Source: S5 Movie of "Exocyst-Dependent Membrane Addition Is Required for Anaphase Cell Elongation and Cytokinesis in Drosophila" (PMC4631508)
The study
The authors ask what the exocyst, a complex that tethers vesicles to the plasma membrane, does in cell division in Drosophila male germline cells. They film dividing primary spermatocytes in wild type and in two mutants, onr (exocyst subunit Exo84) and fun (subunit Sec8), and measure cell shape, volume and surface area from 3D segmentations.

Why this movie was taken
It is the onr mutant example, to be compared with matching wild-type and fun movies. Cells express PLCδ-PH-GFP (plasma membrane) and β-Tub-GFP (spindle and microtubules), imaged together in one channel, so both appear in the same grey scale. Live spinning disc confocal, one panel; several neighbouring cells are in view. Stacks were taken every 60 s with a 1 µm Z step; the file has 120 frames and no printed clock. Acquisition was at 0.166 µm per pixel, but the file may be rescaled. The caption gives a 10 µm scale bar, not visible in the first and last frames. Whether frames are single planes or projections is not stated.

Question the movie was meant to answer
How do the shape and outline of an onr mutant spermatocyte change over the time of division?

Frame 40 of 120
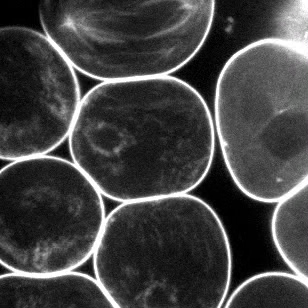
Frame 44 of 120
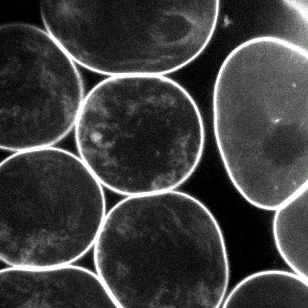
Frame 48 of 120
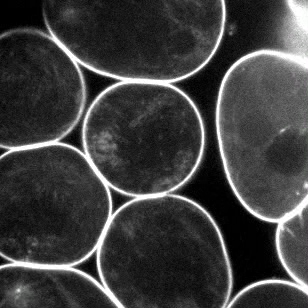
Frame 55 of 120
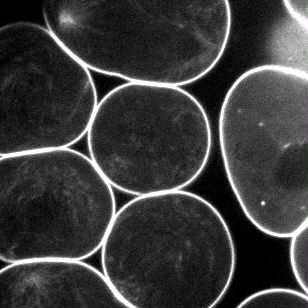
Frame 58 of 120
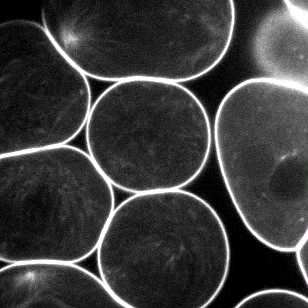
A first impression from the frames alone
Reversible shrinkage of the central cell's cross-section around expected anaphase. Seen: the cell becomes small and round between about frames 40 and 53, loses part of its contacts, then widens and flattens against its neighbours by frame 66. It stays one outline. The membrane remains thin and sharp, and neighbours do not all shrink with it. Inference: the cell lengthens along an axis out of the plane and relaxes, or its cortex stiffens and softens again without a furrow. Either would be an aborted shape change, so the onr block may lie in holding or converting a deformation rather than in starting it.

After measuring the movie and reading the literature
Mutant cell stretches, then slackens, without dividing
A dividing fly sperm-precursor cell lacking normal exocyst function seems to shrink and regrow in this movie, most likely because it briefly stretches partly along the line of sight and then relaxes without splitting, a failed stretch that the source paper already measured in 3D.

The decisive test, 3D segmentation of this cell, cannot be run: the file holds one plane per time point. What follows is therefore seen in two dimensions and inferred in three.

At anaphase a spermatocyte normally stretches along its spindle and then pinches in two. In this onr (Exo84) movie the one fully framed cell does neither in the picture plane. Its outline becomes small and round, then broad again. Its area stays near 415 µm2 until frame 39, falls to about 306 at frames 49-53 and returns to about 380 by frame 65; a second method gives a 30% fall with the same timing. No cleft is seen.

The likeliest reading is a stretch directed partly out of the plane, followed by relaxation. The spindle lies flat at first; by frames 36-42 its poles are out of the plane and its envelope appears as an off-centre ring, just as the section starts to shrink. At constant volume, which the paper reports for onr on average (Fig 4H), a smaller equatorial section means a longer cell. An idealised end-on spheroid gives an aspect ratio of about 1.15, then 1.8, then 1.3. Two mutant cells whose spindles stay in plane show the event from the side: the fun (Sec8) cell goes from 23.4 to 28.2 and back to 25.3 µm, and the cropped top onr cell from 26.2 to 30.9 and back to 28.1 µm. In wild type, two cells form furrows and separate (by eye).

Some evidence cuts the other way. Membrane width rises at frames 41-43 and after 63, so some change of imaging plane is likely, and saturation blunts that test. The spindle looks tilted rather than vertical, so the model may overstate the stretch. A weakly closing ring may also contribute: onr rings narrow by about 10% and reopen (Fig 3B). Drift alone would need almost 6 µm of travel, and the right-hand cell does not shrink then.

The paper already reports this. In onr, aspect ratio peaks at 1.5 and then declines, against 2.4 in wild type. S4I Fig plots one onr cell rising to 1.75 and falling to 1.4, and Fig 4B shows this very cell, skipping its smallest frames. The first reader's idea that the block lies in holding rather than starting the stretch is only partly right, since the average stretch of 11 onr cells is itself much reduced. Cortex stiffening, and the cause of relaxation, are untested here. The finding is real, ordinary for this mutant, and published.

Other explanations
1) Vertical drift or off-equator plane with unchanged shape (about 8% alone; some contribution likely). A sphere would need about 5.9 µm of shift and about 31 degrees of wall tilt. For: no z-stack; line width rises at f41-43 and stays about 0.87 after f63; sharpness test limited by saturation. Against: line is thin again at the minimum; the right-hand cell is not smaller then (vertical chord 25.9 at f38, 27.6 at f46, 27.2 at f50); other cells change at other times. 2) Plane through a shallow waist, i.e. partial ring closure seen end-on (about 5% alone, likely a contribution): onr mean ring dips about 10% and recovers (Fig 3B) while section diameter here falls about 14%; CHVR peaks at 1.015, so a deep furrow is unlikely. 3) Volume loss (about 1%): Fig 4H shows no mean change. 4) Cortex stiffening without lengthening (under 1% as sole cause): cannot shrink the section this much at constant volume; as an added factor it is untested. 5) Segmentation, bleaching or display artefact (under 1%): two area methods and the eye agree, and bleaching does not reverse.

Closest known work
PMC4631508 (opened, source): nearest; same movie, genotype and event, measured in 3D on 11 onr cells. Left as new: only that in S5 it appears as a shrinking cross-section. PMC4006750 (opened, matched passage only): GOLPH3 mutant spermatocytes; wild-type MT bundling accompanied by cell elongation, mutant fails to bundle; no reversible elongation in that passage. PMC8870657 (opened, matched passages only): review listing Sec8 and Exo84 in cytokinesis; no shape data there. PMC5303273 and PMC11050551 (not opened, search results only): Rab1 and COPII cytokinesis failures.

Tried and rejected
Watershed solidity and perimeter outliers were leaks into junction gaps, not clefts; mask opening reduced but did not remove them. Watershed areas of the top, bottom and left cells were corrupted by image borders and dropped. Threshold tracking lost 34 of 120 frames in the central cell, 54 in the lower-left, merged the upper-left, lost fun at f37-43 and after about f79, and failed in wild type, so wild type is judged by eye. Chord tracking failed for LL, UL and B and for the central cell's horizontal chord. The top-cell width leaves part of that cell outside the image and could change as the cell slides. A check crashed on missing values. Nothing here separates stiffening from passive relaxation.

